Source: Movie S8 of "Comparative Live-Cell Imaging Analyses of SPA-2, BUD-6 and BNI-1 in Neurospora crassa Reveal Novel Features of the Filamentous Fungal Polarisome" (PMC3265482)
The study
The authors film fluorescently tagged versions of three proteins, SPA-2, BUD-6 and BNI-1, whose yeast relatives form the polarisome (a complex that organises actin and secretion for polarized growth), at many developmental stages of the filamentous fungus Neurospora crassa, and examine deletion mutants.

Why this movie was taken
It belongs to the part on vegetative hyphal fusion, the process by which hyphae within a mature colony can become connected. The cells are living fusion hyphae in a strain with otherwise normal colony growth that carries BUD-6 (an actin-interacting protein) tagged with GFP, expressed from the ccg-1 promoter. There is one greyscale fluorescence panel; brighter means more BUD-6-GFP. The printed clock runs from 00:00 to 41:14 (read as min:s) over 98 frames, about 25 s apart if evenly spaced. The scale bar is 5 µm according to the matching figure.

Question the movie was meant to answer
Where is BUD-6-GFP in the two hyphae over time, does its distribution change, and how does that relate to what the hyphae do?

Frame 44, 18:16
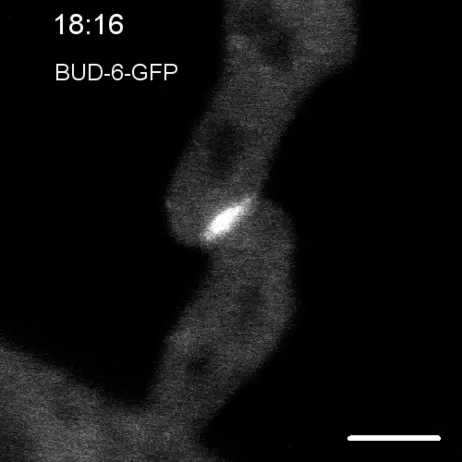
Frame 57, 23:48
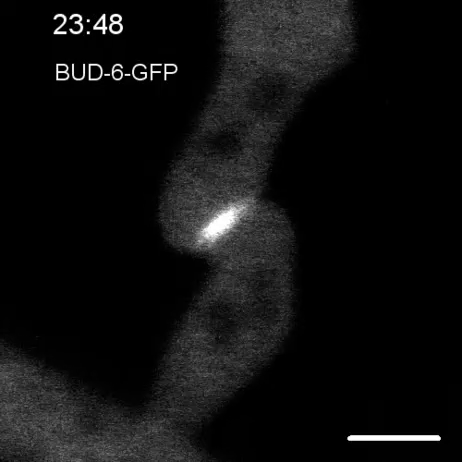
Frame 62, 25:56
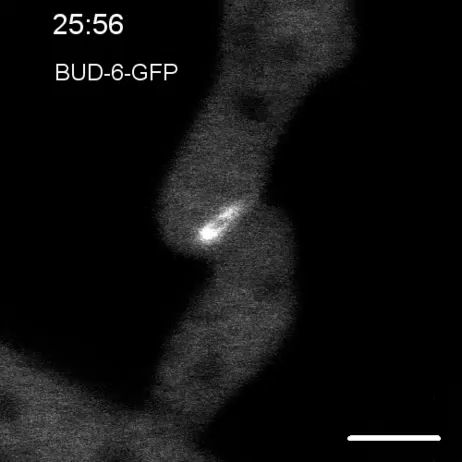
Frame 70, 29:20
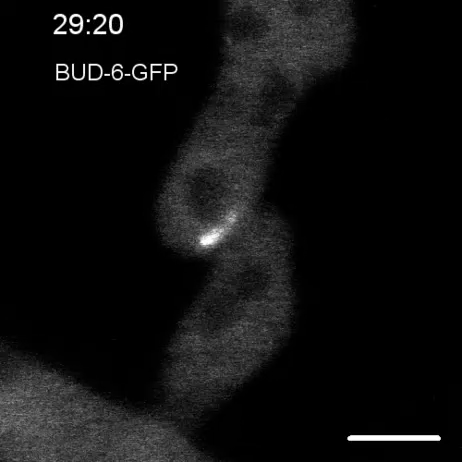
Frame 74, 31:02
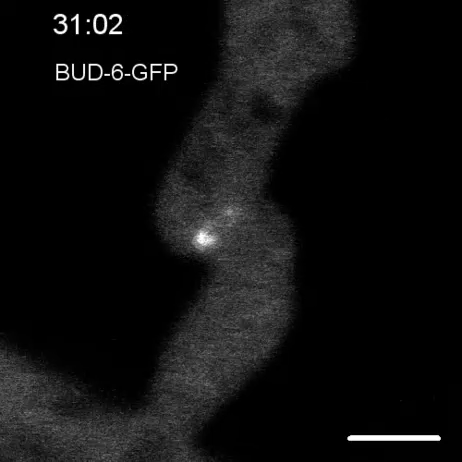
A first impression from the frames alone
BUD-6 band hollows into a loop whose ends move apart, as on the rim of a widening pore. Seen: the band is nearly solid at 24:39. By 25:30 it has a dim centre flanked by two thin strands with brighter ends, and the ends move from about 1.1 to 1.8 µm apart by 28:54 with little change in cell outline. Inference: BUD-6 may ride the margin of the opening pore rather than simply leave when fusion is done, which would suggest a role in enlarging or finishing the opening. The authors describe a BNI-1 ring in germlings; a similar BUD-6 rim in mature hyphal fusion would extend this. The alternative is two cortices separating across a still-closed wall as BUD-6 clears from the middle.

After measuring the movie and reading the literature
BUD-6 patch hollows into ring during fusion
In the one hyphal fusion filmed, the BUD-6 patch at the contact hollows into a ring with bright ends before fading, which fits protein on the rim of an opening pore and is what the authors already report for this movie.

What cannot be tested comes first. This movie has no membrane dye, no cytoplasmic marker in only one partner and no z-stack, so it does not show when, or directly whether, a pore opens, and it says nothing about BUD-6 enlarging it. It is one fusion event.

As the two Neurospora hyphae press together, BUD-6-GFP forms a solid, partly clipped patch at their contact. From frame 60 the patch hollows: two bright ends appear, and their peaks separate from 1.20 µm to 1.90 µm at frame 69 and about 2.0-2.1 µm by frames 71-74, then stay level as the signal fades. The middle drops to about half the weaker end. Two thin strands were detected at mid-band in 6 of 10 frames from 60 to 69. There are no spliced frames, clipping cannot create a dip, and the cytoplasm does not bleach in step. The observation is confirmed.

A further test narrows the reading. If the rim travels outward, fixed outer positions should brighten. The lower-left end does (72 to 164) while the centre falls (180 to 68). The upper-right end does not: it only fades, and its outer edge moves inward slightly. The outer half-maximum width is nearly constant, 2.3 to 2.5 µm, and the cell edge itself shifts a little. So what is seen is a hole growing inside an almost fixed patch, with gain at one end.

A tilted ring on the margin of an opening pore remains the best explanation, at about 80%. Signal gain at one end argues against simple loss, and late in the movie the centre nears cytoplasm level in a few frames, with dark organelles at or beside the gap. Central clearance without rim movement, and two cortices parting across a closed wall, are not excluded.

No other opened movie (0 of 3) resolves the loop. In Movie S2 the germling BUD-6 bar lengthens and narrows, and in Movie S3 the SPA-2 patch becomes two spots; both are consistent. I saw no BNI-1 ring in Movie S10.

The source paper already reports this: a ring that "increased in diameter" and BUD-6 at "the rim of the opening fusion pore", with the hollow loop in Figure 5A, outward arrows in Figure 15B and an entry in Table 3. CSR-3 and MSS-4 make similar expanding rings. Nothing qualitative is left as new; only the one-event measurements are added.

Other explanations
1) Clearance from the middle of a fixed patch, without rim movement (about 11%). For: nearly constant outer width, right end only fades, total signal falls. Against: the left end gains signal and its edge moves out about 0.2 µm beyond the cell edge's own shift. This rival overlaps with a pore opening inside the patch.
2) Two cortices parting across a still-closed wall (about 8%). For: two strands, one each side, in 6 of 10 frames; no direct test of opening. Against: strands join at bright ends and no dark wall line is seen between them later.
3) Focus, tilt, clipping or drift alone (about 1%). For: focus or tilt change at f70. Against: a trend over about 14 frames and no mask trend.

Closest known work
PMC3265482 (source, opened): same movie, same claim; nothing qualitative is left as new.
PMC12561907 (opened): CSR-3 forms an expanding ring-like structure at contact sites in germlings and in mature hyphae; different protein.
PMC3521734 (opened): MSS-4 expands concentrically around the expanding fusion pore; different protein.
PMC3210136 (CDC-42/RAC): seen in search only, not opened.

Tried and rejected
Duplicate, splice, clipping, bleaching and outline checks; a check stopped on an error and was redone in a check. Neck-edge measurement ran to the crop limits and was uninformative. The dark-organelle test gives only late values and cannot date opening. Fixed-position intensity test: passed at the left end, failed at the right end. S2 is too clipped for a mid-band dip test. Searches for other BUD-6 fusion rings returned only the source paper. My first draft's reading that both ends move outward was withdrawn after a check.

